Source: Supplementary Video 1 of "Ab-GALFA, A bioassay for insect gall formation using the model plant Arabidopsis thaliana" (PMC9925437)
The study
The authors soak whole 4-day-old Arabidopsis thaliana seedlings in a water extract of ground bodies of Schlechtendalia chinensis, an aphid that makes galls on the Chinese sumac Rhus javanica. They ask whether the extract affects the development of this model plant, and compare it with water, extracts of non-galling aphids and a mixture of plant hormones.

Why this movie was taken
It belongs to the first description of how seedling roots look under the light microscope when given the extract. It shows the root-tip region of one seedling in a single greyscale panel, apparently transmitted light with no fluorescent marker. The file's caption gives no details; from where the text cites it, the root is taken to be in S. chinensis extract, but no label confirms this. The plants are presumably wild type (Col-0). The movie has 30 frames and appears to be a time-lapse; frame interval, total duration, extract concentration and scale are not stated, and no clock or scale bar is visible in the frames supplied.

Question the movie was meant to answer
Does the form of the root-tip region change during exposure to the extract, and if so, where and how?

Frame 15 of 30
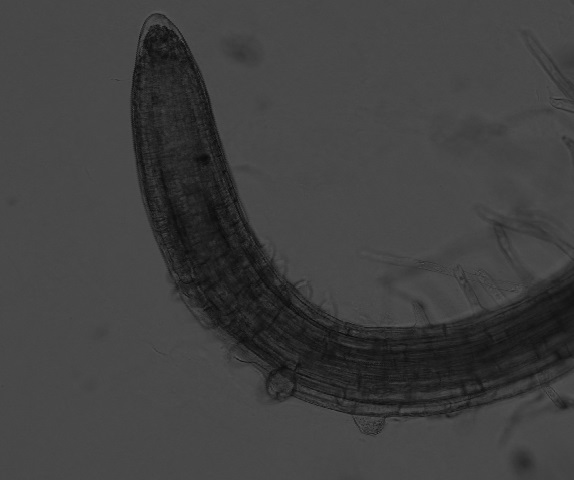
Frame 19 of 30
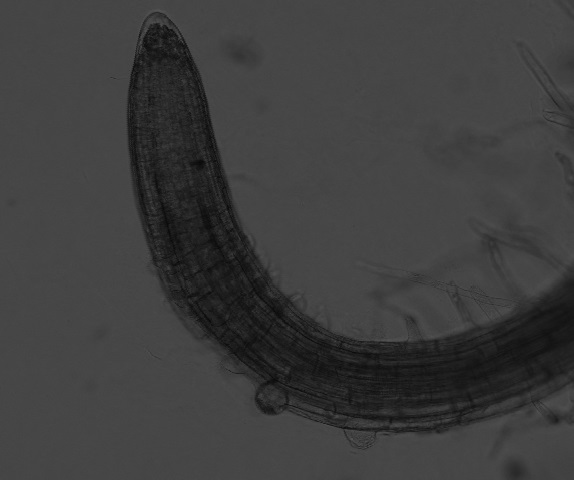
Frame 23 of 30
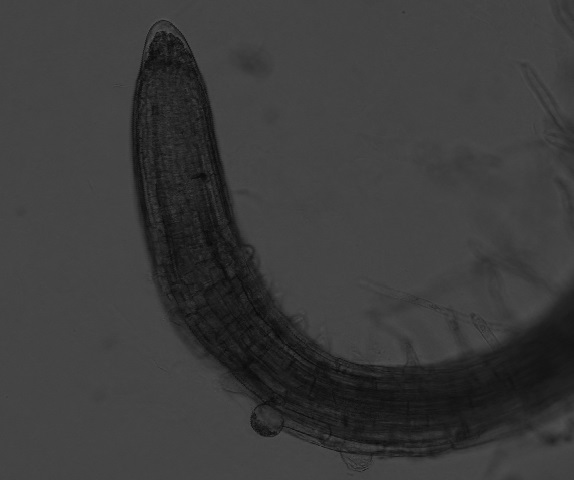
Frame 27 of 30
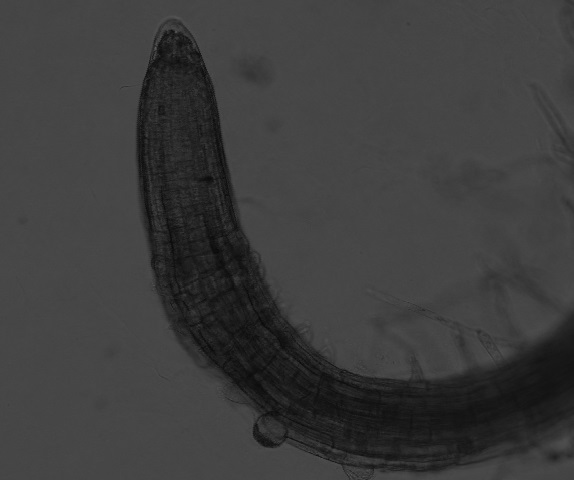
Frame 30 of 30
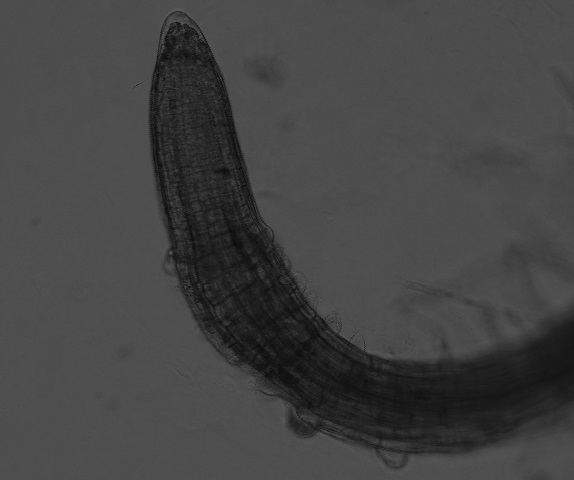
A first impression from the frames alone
Radial swelling with a sharp shoulder while the meristem keeps its width. Seen: the zone behind the meristem thickens progressively, ending about 17% wider by the earlier notes, with a shoulder in frames 27-30. Deeper files bow outward and cells look nearly as wide as long, while the meristem stays narrow. Established: ethylene, auxin, weakened cellulose or disturbed microtubules can turn axial into radial expansion. Inference: cells change growth direction on leaving the meristem, which could be an early step toward a swollen or callus-like tip. The cause is untested here.

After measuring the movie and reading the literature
Root thickens just behind its unchanged tip
In one seedling root, said to be soaking in gall-aphid extract, the stretch just behind the dividing tip grew about 17% wider while the tip barely changed, and lengthening further back was already fading when this began.

What could not be tested comes first. This is one root in one movie. There is no water or other-aphid movie, no replicate, no clock and no optical section, so cause, specificity to the extract and true cross-sectional area stay open.

The first reader saw the zone behind the meristem thicken while the meristem stayed narrow. That is right. Width at 250-310 px from the apex rose 17-18%. It changed by 0-3% over the first 220 px and by 3% at 340-380 px. Swelling began at about frames 9-13, slightly earlier than stated, with a shoulder near 235 px by frame 22. Deeper walls also moved apart. A meristem landmark kept its lateral position, arguing against rotation.

I then followed the tissue with 23 tracers. Of those starting at 190-260 px, 6 of 8 widened by more than 8%. Of those at 270-340 px, 0 of 8 did; of those at 120-180 px, 0 of 7 did. The last group had not yet reached the swelling site, so the meristem is spared by position and is not shown to resist. Lengthening between 245 and 385 px fell from 2.6-4.5 px per frame to about 1 by frame 9 and near zero by frame 15. Width was then up only 4.6%, and most of the 17% came later. The phases nevertheless overlap, the speeds are noisy, and the swelling tissue itself lengthened about 1.5-fold before stopping. 'Cells change growth direction' is therefore too simple: elongation fades and growth becomes less directional. An early step toward callus is unsupported, because no new cell files could be resolved.

The mechanism is inference. The authors report disordered microtubules in treated roots, and IAA and ABA in the extract. In rice, auxin blocks elongation and ABA drives cortical widening; ethylene precursor keeps Arabidopsis cells from elongating. Osmotic stress gives a similar swollen transition zone, so general stress remains a strong rival.

The source paper already says the root and elongation zone thicken, citing this movie, and plots wider epidermal cells. Its data show widening into the division zone after longer treatment, which partly disagrees with a spared meristem. One treated still shows a pale narrower tip before a darker region (Supplementary Fig 2). What remains new is the time order and the tissue limit, in one root. The limit may only reflect the age at which cells can widen. Replicate roots and water controls filmed identically would decide; equal swelling in water would refute an extract effect.

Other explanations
1. Rotation of a flattened root (about 5%). Against: the dark meristem landmark stays at 24.5 to 24.0 px lateral position in frames 16-30, the large round bulge stays on one margin, and widening is confined to one tissue segment. Not excluded by optical section.
2. Coverslip flattening, focus change, or surface bulges inflating the outline (about 8%). For: focus drifts; bulges abundant. Against: inner walls separate by about 13-18 px, while root in front and behind changes 0-3%.
3. General stress of immersion, light or osmolarity as the trigger (about 35%, not excluded). For: many stresses reduce elongation, and osmotic stress swells the transition zone in ttl1 and transiently in Col-0. Against: the paper says other aphid extracts lack the change, from stills only. One A. pisum still (Supplementary Fig 2) also has many hairs near the tip.
4. Cell division or callus as the cause (about 5%). For: ectopic PLT1/WOX5 in the paper. Against: no new files could be resolved, which at this image quality is weak evidence.
5. For the tissue limit: tissue already beyond 270 px may be past the stage at which any root can widen, with no link to timing of treatment (about 40%; needs later or staggered treatment).

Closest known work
Nearest: PMC9925437 (source; opened): the same thickening, wider cells and microtubule disorder at endpoint. Left as new: only the time order and the tissue-following result, in one root.
PMC7915054 (opened, passages): osmotic stress first limits anisotropic elongation; epidermis and cortex of the transition and elongation zones swell in ttl1 and transiently in Col-0, with hairs nearer the tip. Same form; different stimulus, scale of days.
PMC9335218 (opened, passages): rice, auxin stops elongation and ABA drives cortical widening downstream of ethylene. Same two parts; different species, 24-48 h ABA.
PMC3502322 (opened, passages): 3 h ACC keeps Arabidopsis cells from entering elongation; ectopic hairs; stresses converge. Same loss of elongation; no width data in passages read.
PMC3853581 (opened, passages): under suppressed expansion, microtubules reorient in the elongation zone but stay transverse in the meristem. Fits a spared meristem; no swelling time-lapse.
PMC10217847 (abstract opening only): griseofulvin and trifluralin swell root tips. PMC3177261: tried, not available.

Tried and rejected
Drift, intensity change, repeated frames: rejected as causes. Rotation: landmark steady during swelling, not excluded by section. Outline bulges alone: inner walls also separate. A clean sequence of complete arrest and then swelling: rejected, the phases overlap. A pure swap of length for width: rejected, the widening tissue also lengthened about 1.5-fold before stopping. 'Meristem tissue resists swelling': not claimed, since tracers from 120-180 px had not reached the swelling site by the end. Counting divisions: image quality insufficient.

